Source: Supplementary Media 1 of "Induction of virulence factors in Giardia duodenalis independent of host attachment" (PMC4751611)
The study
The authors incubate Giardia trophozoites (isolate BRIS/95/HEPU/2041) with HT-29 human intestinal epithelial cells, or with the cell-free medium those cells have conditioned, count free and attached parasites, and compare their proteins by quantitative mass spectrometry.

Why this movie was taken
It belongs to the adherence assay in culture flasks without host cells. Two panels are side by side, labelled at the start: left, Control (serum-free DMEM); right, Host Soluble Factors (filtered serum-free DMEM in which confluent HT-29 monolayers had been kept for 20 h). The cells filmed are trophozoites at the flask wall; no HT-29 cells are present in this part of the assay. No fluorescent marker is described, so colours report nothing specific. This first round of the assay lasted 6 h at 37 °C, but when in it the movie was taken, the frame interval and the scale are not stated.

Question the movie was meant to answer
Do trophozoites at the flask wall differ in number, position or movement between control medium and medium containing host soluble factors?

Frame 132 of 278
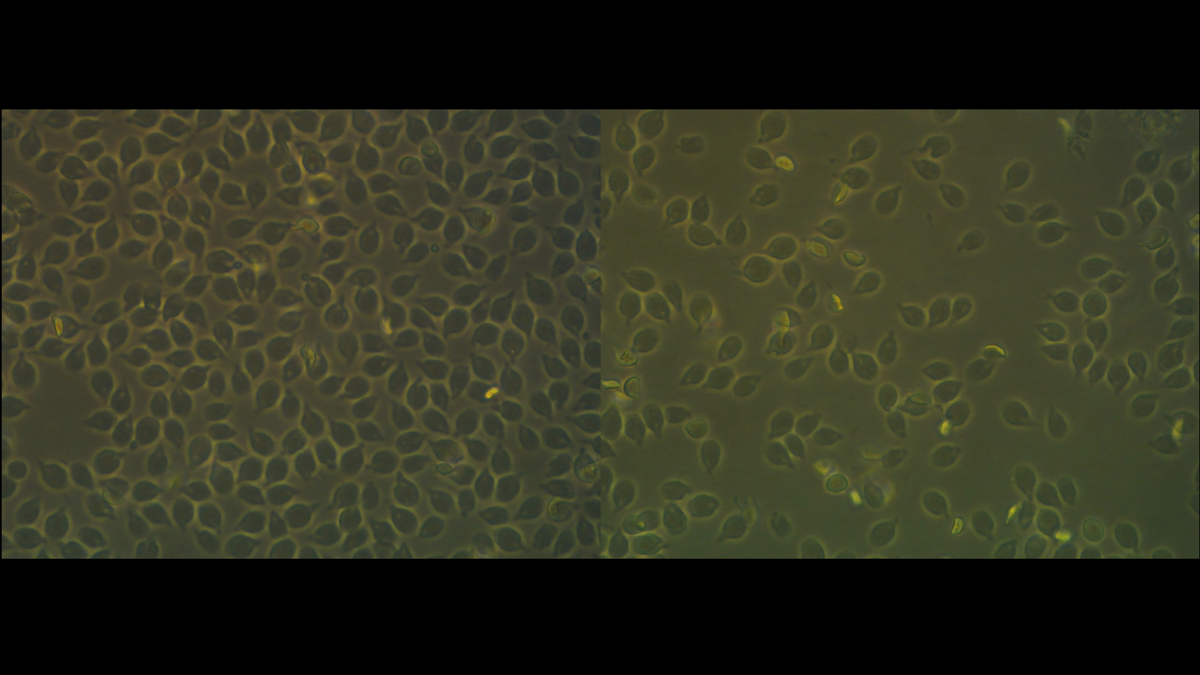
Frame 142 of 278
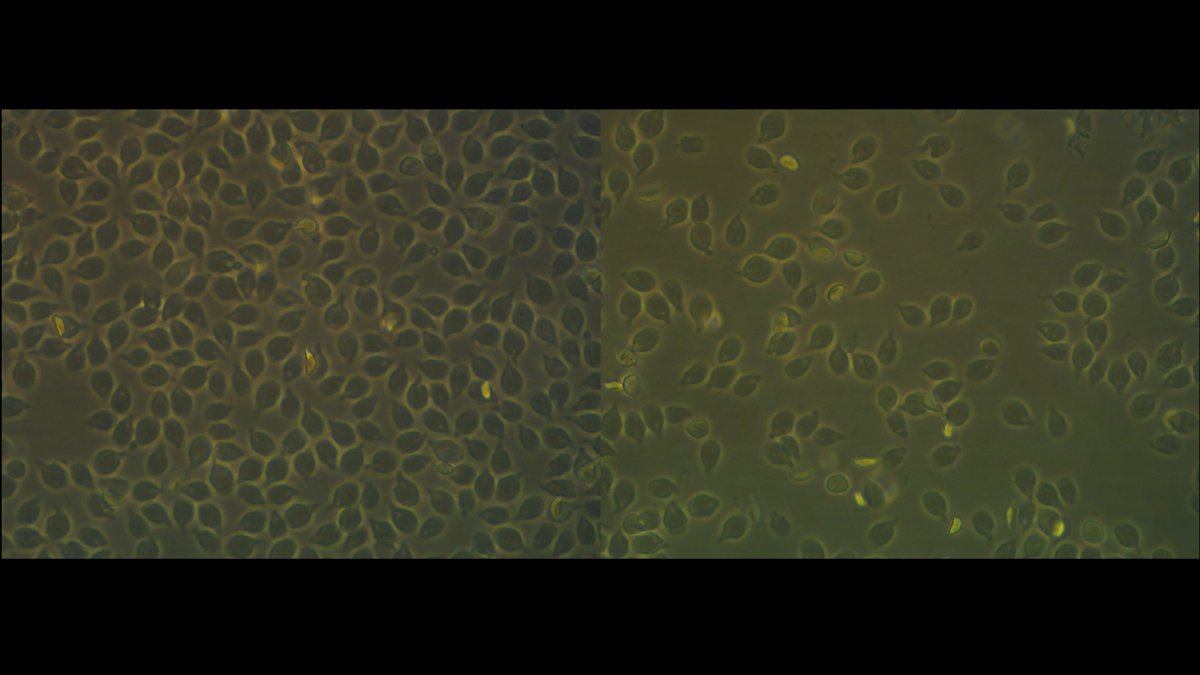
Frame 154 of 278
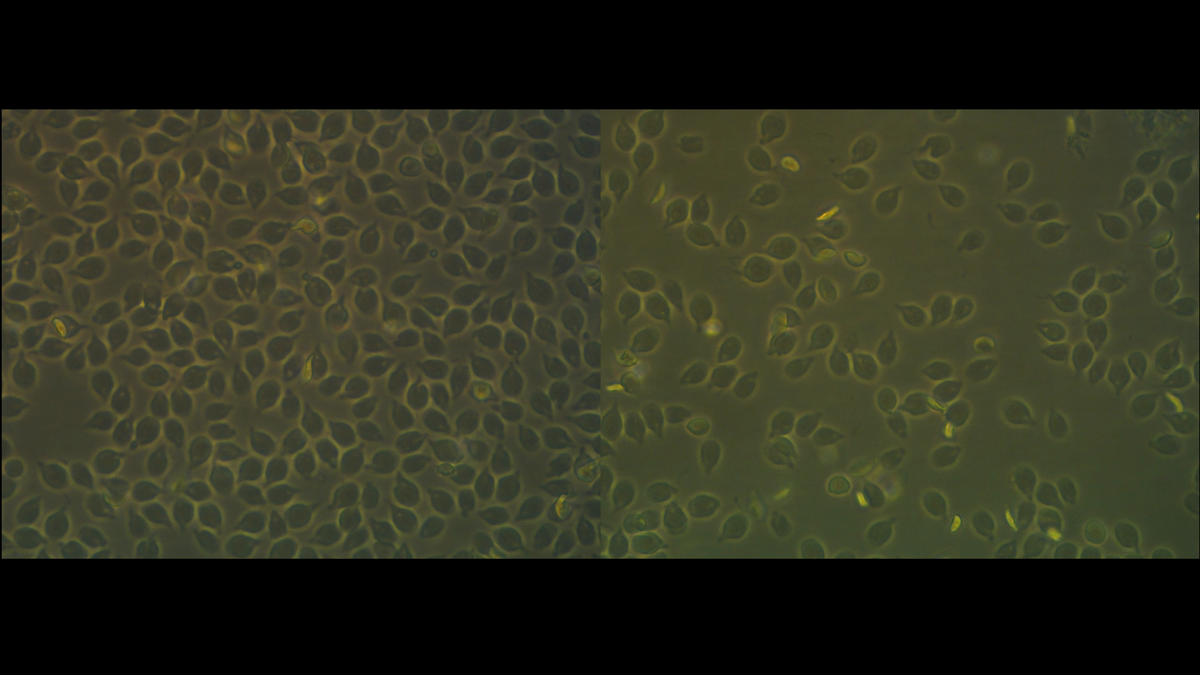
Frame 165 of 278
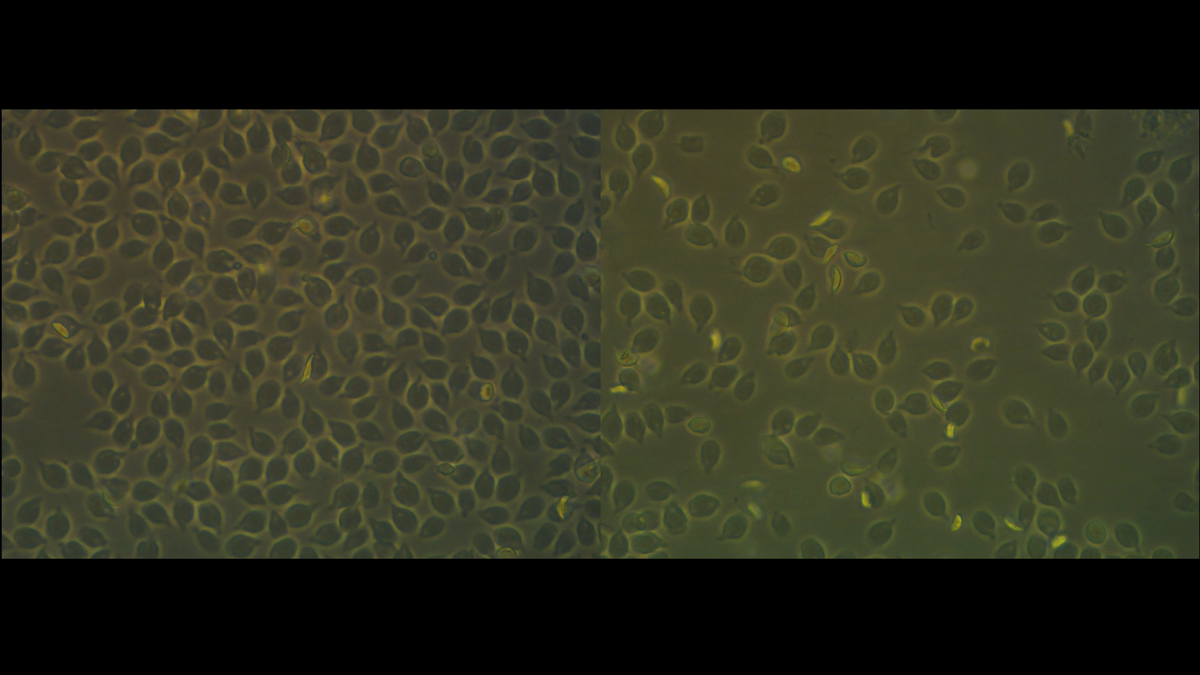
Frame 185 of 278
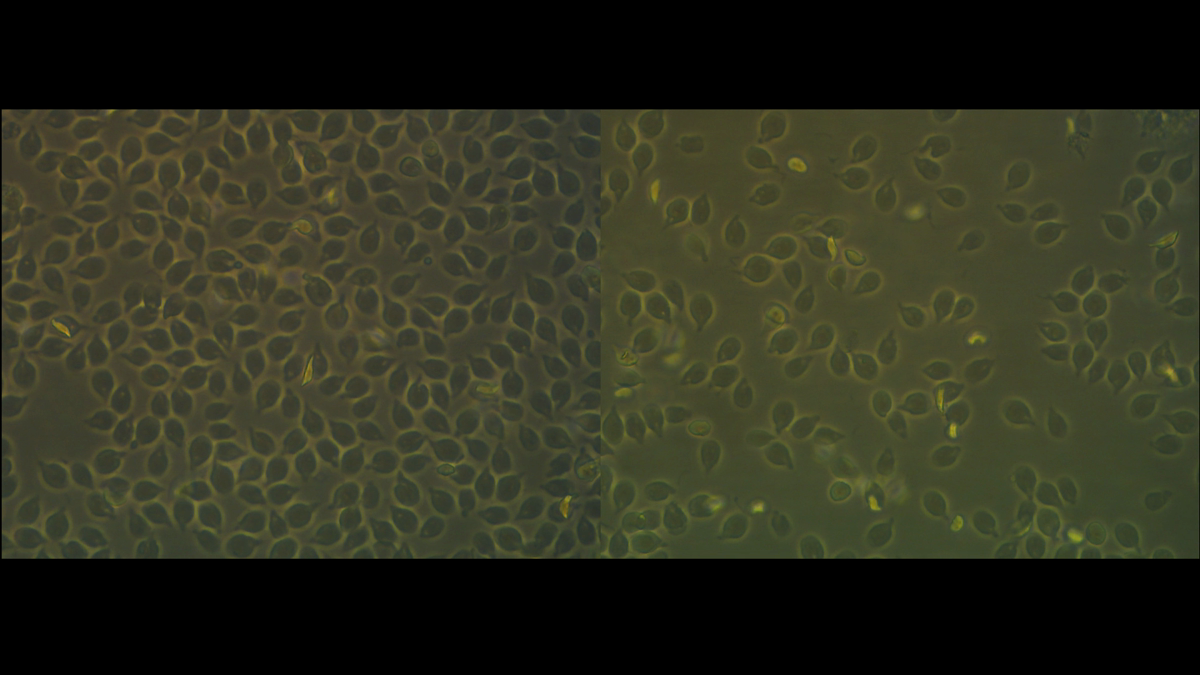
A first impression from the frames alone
Some flat cells keep turning one way rather than rocking, and several seem to share the same sense. The notes emphasise a cell that rocked to and fro before letting go. Three other dark, flat cells appear to turn progressively while staying near their place: the tail goes from sideways toward upright, and in two of them beyond it, over many images. All three appear to turn in the same sense, but a flat cell near the lower margin seems to turn the other way, so a shared handedness is only a suggestion. From established knowledge, the ventral disc is a chiral spiral of microtubules, so a loosened disc or asymmetric flagellar beat could give a turning bias. None of the three visibly lifts, so turning need not lead to release.

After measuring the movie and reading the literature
A few attached Giardia slowly pivot in place
In one filmed field with gut-cell-conditioned medium, 8 of 67 trackable wall-attached Giardia turned by more than 20 degrees without letting go (4 of 186 in control), but 6 turned one way and 2 the other, so a shared turning direction is not established.

Giardia clings to surfaces with a spiral ventral disc. The question is whether flat, attached cells in host-conditioned medium turn steadily one way, and whether they share that way. Said first: with one field per medium, no frame interval and unknown image orientation, neither a medium effect nor absolute handedness can be tested here.

The movie contains 26 distinct images per panel, each held for about 11 frames, with under 2.6 px drift. Headings were measured with a rotating teardrop template, accurate to within 1 degree on artificially rotated cells.

Turning is real for some cells. The lowest cell of the left trio stays still for about half the file and then swings 145 degrees counterclockwise in the image. The cell below the right-hand group turns about 190 degrees, less cleanly tracked because bright cells pass over it. The third, as best I can match it, first rocks clockwise and then turns about 60 degrees the other way. Two unlisted cells turn steadily by 95 and 49 degrees. All stay flat, so turning does not require release.

A shared sense is not established. Beyond 30 degrees a strict set of 67 cells gives 8 counterclockwise to 1 clockwise, which is tempting, but the mean, +5.5 +/- 3.2 degrees, does not differ clearly from zero. A measure that resists one-image misfits gives 6 to 2 beyond 20 degrees, an inclusive set 11 to 5 beyond 30, and some clockwise turners were lost to tracking rules. Control cells, whose disc should be the same left-handed spiral (inference), split 2 to 2.

The amount of turning does differ in these two fields: 8 of 67 conditioned-medium cells against 4 of 186 controls by that measure, also when cells of similar spacing are compared. Against a strong reading, most cells hardly turn, three control cells also turn by 55 to 65 degrees, two of them together as neighbours, and bright swimmers add noise mainly in conditioned medium.

This puts numbers on the authors' remark that adherent cells in conditioned medium are semi-motile while controls hold position. Figures 1, 2, 3 and 5 show no turning. Weakened attachment that lets flagella pivot the body is the likeliest cause, but it is inferred: skimming with an incomplete seal and proposed flagella-driven rotation are published, and swimming Giardia show no net turning direction on epithelium. I found no openly licensed paper measuring pivoting of attached cells. The result is a modest extension of the source paper; handedness remains a suggestion.

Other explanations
1. A true shared handedness from the left-handed disc spiral or an asymmetric beat, about 0.1. For: strict count beyond 30 deg is 8 CCW to 1 CW (simple sign test p about 0.04), and the four most persistent turners are CCW. Against: 6:2 and 5:1 with the misfit-resistant measure (sign tests about 0.29 and 0.22), 11:5 inclusive, CW turners lost to tracking rules, means not different from zero, control evenly split. Mirroring unknown.

2. Passive turning by neighbours, collisions or regained space, about 0.3 as a contributor. For: (97,99) jumps when its neighbour leaves, (274,143) turns as its neighbour moves, and two adjacent control cells, (222,480) and (233,507), turn together. Against: (77,353) and (122,137) turn steadily and mostly alone.

3. Crowding rather than medium keeps control cells still, about 0.15. Against: no correlation of net turn with spacing inside either panel (rho 0.007, p 0.92; -0.17, p 0.17), and the excess survives spacing matching. For: only 19 sparse control cells, one field.

4. Angle noise from bright swimmers, mainly in the conditioned panel, about 0.15 for the small population difference. It cannot explain the large turns, which are visible by eye.

5. Drift, stage rotation or head-tail confusion, under 0.03.

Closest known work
Nearest: PMC4751611 (source, opened by search terms). Same movie, calls the cells semi-motile and controls stationary. Left as new: only the angles and counts, and that direction is not shown to be shared.

PMC8805028 (opened by search terms): Giardia swimming on intestinal epithelium circles with pauses and has no net clockwise or counterclockwise tendency (mean 0.41 deg per 15 um, wide spread). Similar answer on direction, but for swimming, not attached, cells.

PMC3150270 (opened by search terms): attachment stages, skimming with incomplete seal, anterior flagella proposed to drive rotation. Same mechanism class; no turning of attached cells measured in the passages read.

PMC3439489 (opened by search terms): disc is a left-handed spiral; structure only.

PMC8986099 and PMC9089883 (opened by search terms): attachment stages and skimming; no cell rotation or handedness in the passages read.

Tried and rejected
Threshold outlines were broken in the conditioned panel. Nearest-neighbour linking gave background matches and 180-degree flips and was replaced by angle-continuous tracking. Apparent turns rejected by eye: background patches, cells under bright cells, a refractile cell scored -117, first-image misfits. Hand-seeded tracks at (224,547), late (132,532), and (127,99) after release followed empty wall or a lifted cell; (202,334) gave only +12. Raw first-to-last counts beyond 20 deg (11 of 67, 8 of 186) were replaced because the recheck showed misfits, for example a background patch at (83,410) and occlusion errors at (74,253), (254,374) and (226,246) in control; (312,294), (108,499) and (259,382) fell below 20 deg in conditioned medium. Crowding: no within-panel correlation.

